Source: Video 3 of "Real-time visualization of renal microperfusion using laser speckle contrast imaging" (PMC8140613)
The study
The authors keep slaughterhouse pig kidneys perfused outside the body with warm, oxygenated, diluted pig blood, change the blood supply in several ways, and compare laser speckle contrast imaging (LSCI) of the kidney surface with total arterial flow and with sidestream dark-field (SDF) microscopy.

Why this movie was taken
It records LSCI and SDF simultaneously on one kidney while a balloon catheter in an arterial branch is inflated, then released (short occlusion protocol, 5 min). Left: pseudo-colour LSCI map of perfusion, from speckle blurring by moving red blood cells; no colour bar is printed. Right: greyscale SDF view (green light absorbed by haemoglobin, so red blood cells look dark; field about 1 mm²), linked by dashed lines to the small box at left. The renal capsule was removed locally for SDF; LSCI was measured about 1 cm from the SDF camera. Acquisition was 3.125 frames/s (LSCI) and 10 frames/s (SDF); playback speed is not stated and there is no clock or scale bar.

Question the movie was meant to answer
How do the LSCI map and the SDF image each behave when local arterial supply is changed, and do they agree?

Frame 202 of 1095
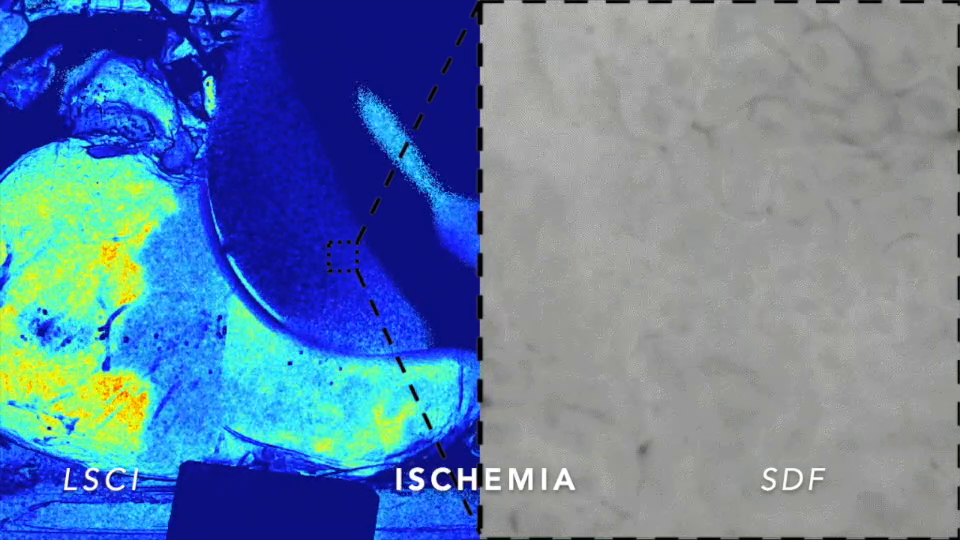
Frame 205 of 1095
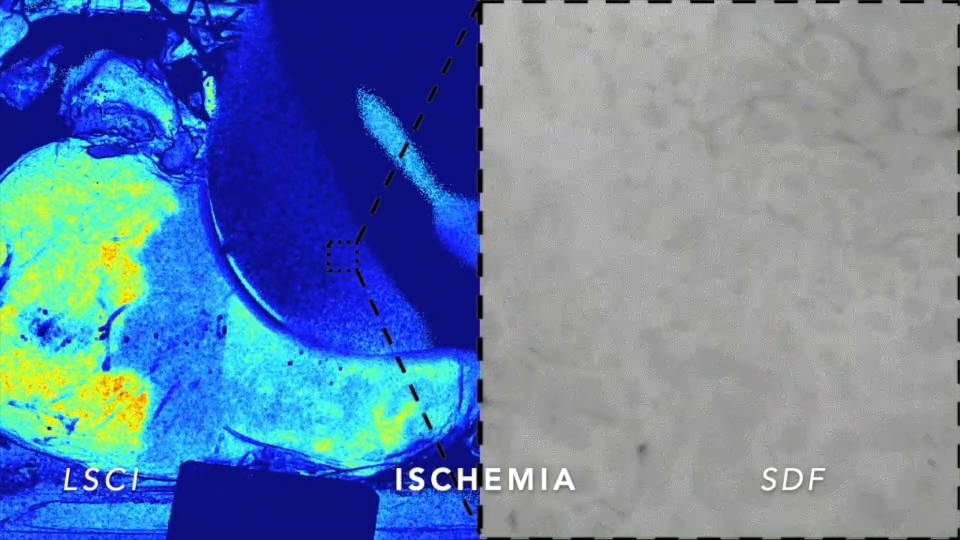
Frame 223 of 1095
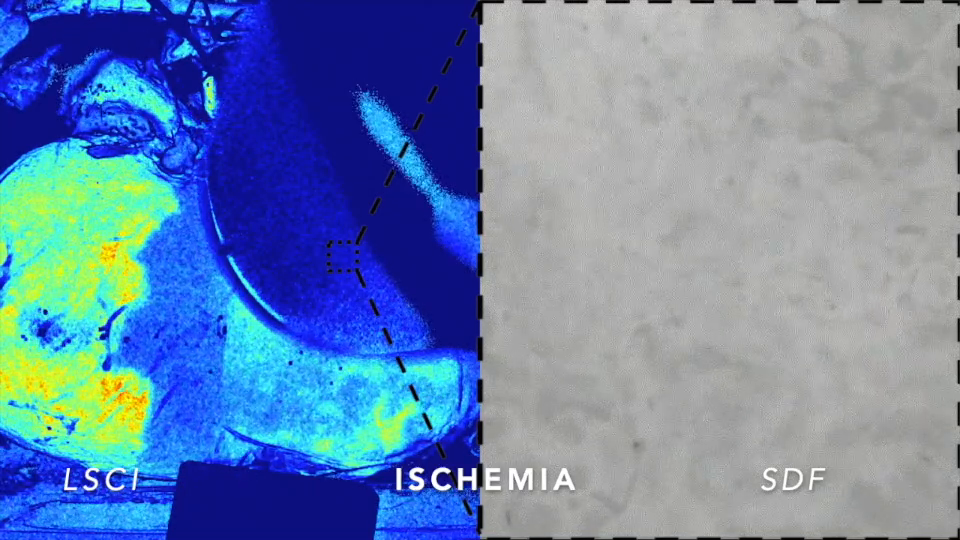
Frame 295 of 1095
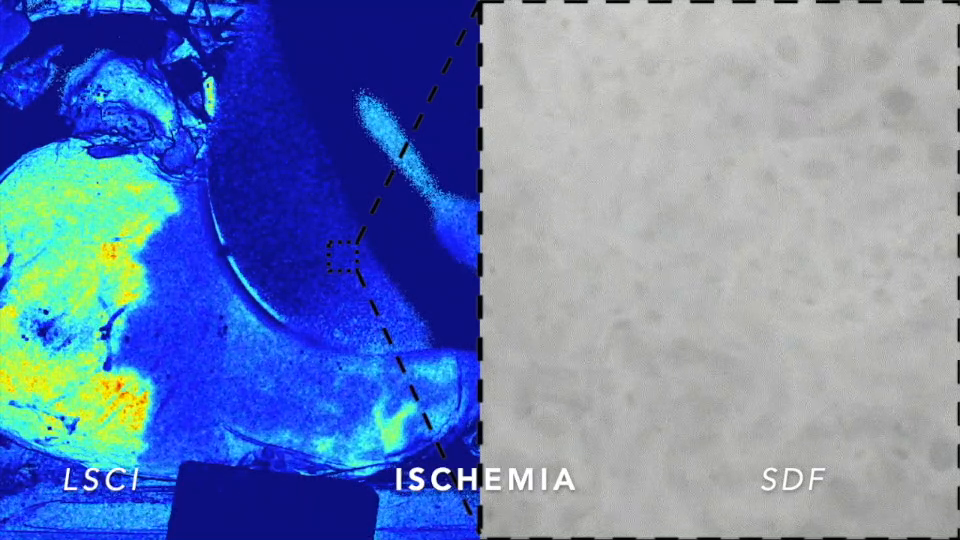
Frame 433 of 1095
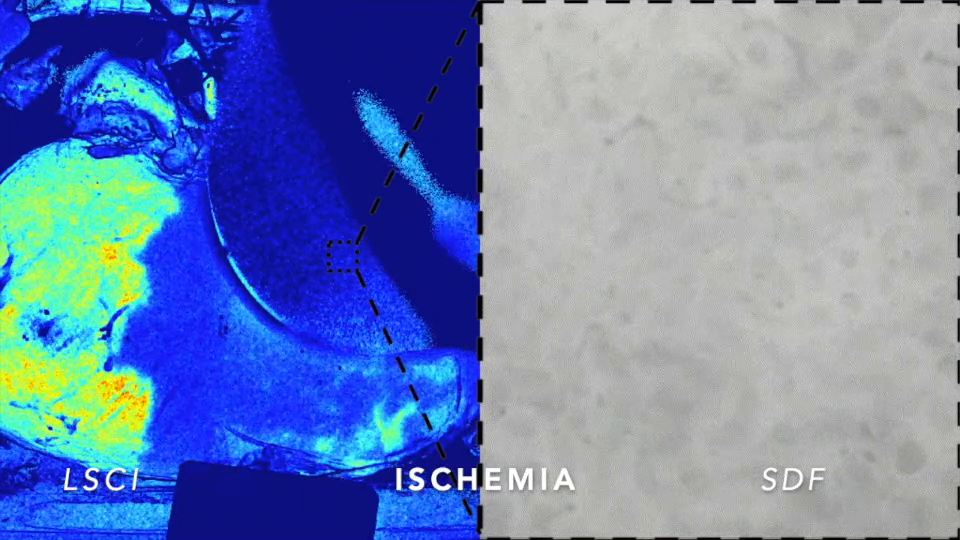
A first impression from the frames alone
The order of SDF and LSCI changes is not the same at occlusion and at release. At occlusion, LSCI falls about 20 frames before the SDF field pales. At release both start near frame 993, and SDF is back to baseline darkness by about frame 997, while LSCI reaches baseline only near frame 1010. A single fixed time offset between the recordings would shift both events the same way, so it does not explain this asymmetry. A volume-flow loop would: microvessels hold blood after flow stops, then refill before red-cell speed recovers. Separately edited clips, camera gain, LSCI time averaging or the 1 cm between sites could also produce it.

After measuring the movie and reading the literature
Kidney blood content and flow change out of step
In one film of one pig kidney, the flow map fell before the microscope view paled when an artery branch was blocked, but the microscope view darkened first on release; a curved link between flow and blood content plus a small timing offset can explain most of this, so a true biological loop is not shown.

The decisive test cannot be run: only one occlusion in one kidney shows both methods, without time stamps. The two other movies contain no SDF, and my test for unequal clocks was significant in only 1 of 3 LSCI regions (p = 0.015, 0.16, 0.12).

What is seen is solid. Laser speckle reports red-cell motion; SDF darkness reports red-cell content. On occlusion LSCI starts falling at frame 174.5 and SDF starts paling at 196.75. All 117 of 117 occluded blocks reach a 10% fall before SDF does, although some distal blocks reach half-change later than SDF. On release the starts differ by only about one decoded frame, but SDF reaches half-change at 996 and LSCI at 1005; SDF returns to baseline at 997 and LSCI at 1010. SDF then becomes darker than before occlusion, as Fig. 8 shows. Shared repeated frames do not cause the difference.

The cause is not established. The first reader argued that one fixed offset cannot explain opposite orders. That holds only if content follows flow linearly. If content saturates, it stays full during early flow loss and refills with little flow. With any monotonic curve and darkness capped at baseline, one offset of 4 frames reduces the residual from 0.101 to 0.017, below noise at 0.042. This is my leading explanation, about 60%.

Several measurements go against it. Without the cap, a single offset leaves 0.071, above noise, while two different offsets fit to 0.041. SDF was not saturated optically, because it darkens further after release. Its mean and beat are unchanged for 22 frames while LSCI halves, which fits a misplaced clip better than gradual emptying; yet no splice was found. The best uncapped fit, 0.031, is LSCI lagging SDF with a 10-frame constant. Camera averaging is an unlikely source, since LSCI jumps about 30% of its range in two frames, so slower recovery of flow than of content remains possible. In contrast, content lagging flow makes the fit worse at every constant tried. Thus the proposed holding of blood after flow loss is not supported as a simple lag, while refilling before speed recovers is not excluded.

The paper reports correlation, not order or lag. Rat kidney work shows blood volume falling on occlusion and cortical flux falling less abruptly than total flow. What is left as new is one unequal ordering, of uncertain cause.

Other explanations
1. True flow-content hysteresis (about 20%). For: at the same LSCI level SDF is darker on release than on occlusion, and uncapped data keep a loop after a single offset. Against: content that lags flow, with a free static curve, makes the fit worse at every time constant tried (0.157 to 0.163-0.451; capped 0.101 to 0.107-0.275). The form in which content leads and flow recovers late is not excluded (see 3).
2. Separate editing or unequal clocks with no nonlinearity (about 20%). For: flat SDF with unchanged beat for 22 frames; best uncapped offsets -22 and +11. Against: no splice seen; beat difference significant in 1 of 3 regions; aliasing leaves its sign unknown, and the simplest branch has the wrong sign.
3. LSCI time averaging, or slower recovery of flow than content. For: filtering SDF with a 10-frame constant before comparison reduces the uncapped residual to 0.031, below noise: the best fit of all. Against averaging in the instrument: LSCI moves about 30% of its range in two frames (1005-1007), and jumps similarly in Video 1, which such a filter should prevent. As physiology it is part of rival 1.
4. The 1 cm separation or regional delay. For: distal blocks reach half-change as late as 215. Against: 117 of 117 blocks reach 10% before SDF at onset.
5. Camera gain or hard cut at 994-997 (under 5%): darkening is spread over several frames.
6. Colour-map nonlinearity: unavoidable here; it affects curve shape and half-times, not onset order.

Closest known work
Nearest: PMC8140613 (opened), the same recording, reported as a correlation; left as new is only the unequal order in this one occlusion.
PMC13675240 (opened, passages): rat kidney, total haemoglobin and blood volume fraction fall on aortic occlusion; no lag against speckle flow in the passages read.
PMC4951703 (opened, passages): rat kidney, total flow stops at once on occlusion, cortical laser flux falls less abruptly; no blood content.
PMC12543367 (opened, passages): human scalp, speckle flow and volume both fall on artery occlusion with different waveform changes; no release-order loop in the passages read.
PMC4850477 (opened, passages): combined SDF-LSCI; speckle rate depends on red-cell fraction and scattering as well as speed; no occlusion.
PMC12993253 and PMC7064242 (opened, passages): pig kidney perfusion at 60 beats/min; the source paper states no rate in the passages read.

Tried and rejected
My first reading, that the beat proves unequal clocks, was withdrawn: surrogate p = 0.015, 0.16, 0.12. A 60 beats/min alias that matched a 5-min occlusion was rejected once repeated frames were allowed for (residual variance 0.77 against 0.26), so lags are given in frames only. First-order lag models driven by LSCI fitted badly (rms 0.155 at best). Lag of content behind flow with a free curve made the fit worse; lag of LSCI behind SDF made it better. LSCI beat phase showed no clear jump, so no LSCI cut was found. Ten literature searches (reads among them) found no kidney SDF-LSCI loop; the search covers titles and abstracts only.

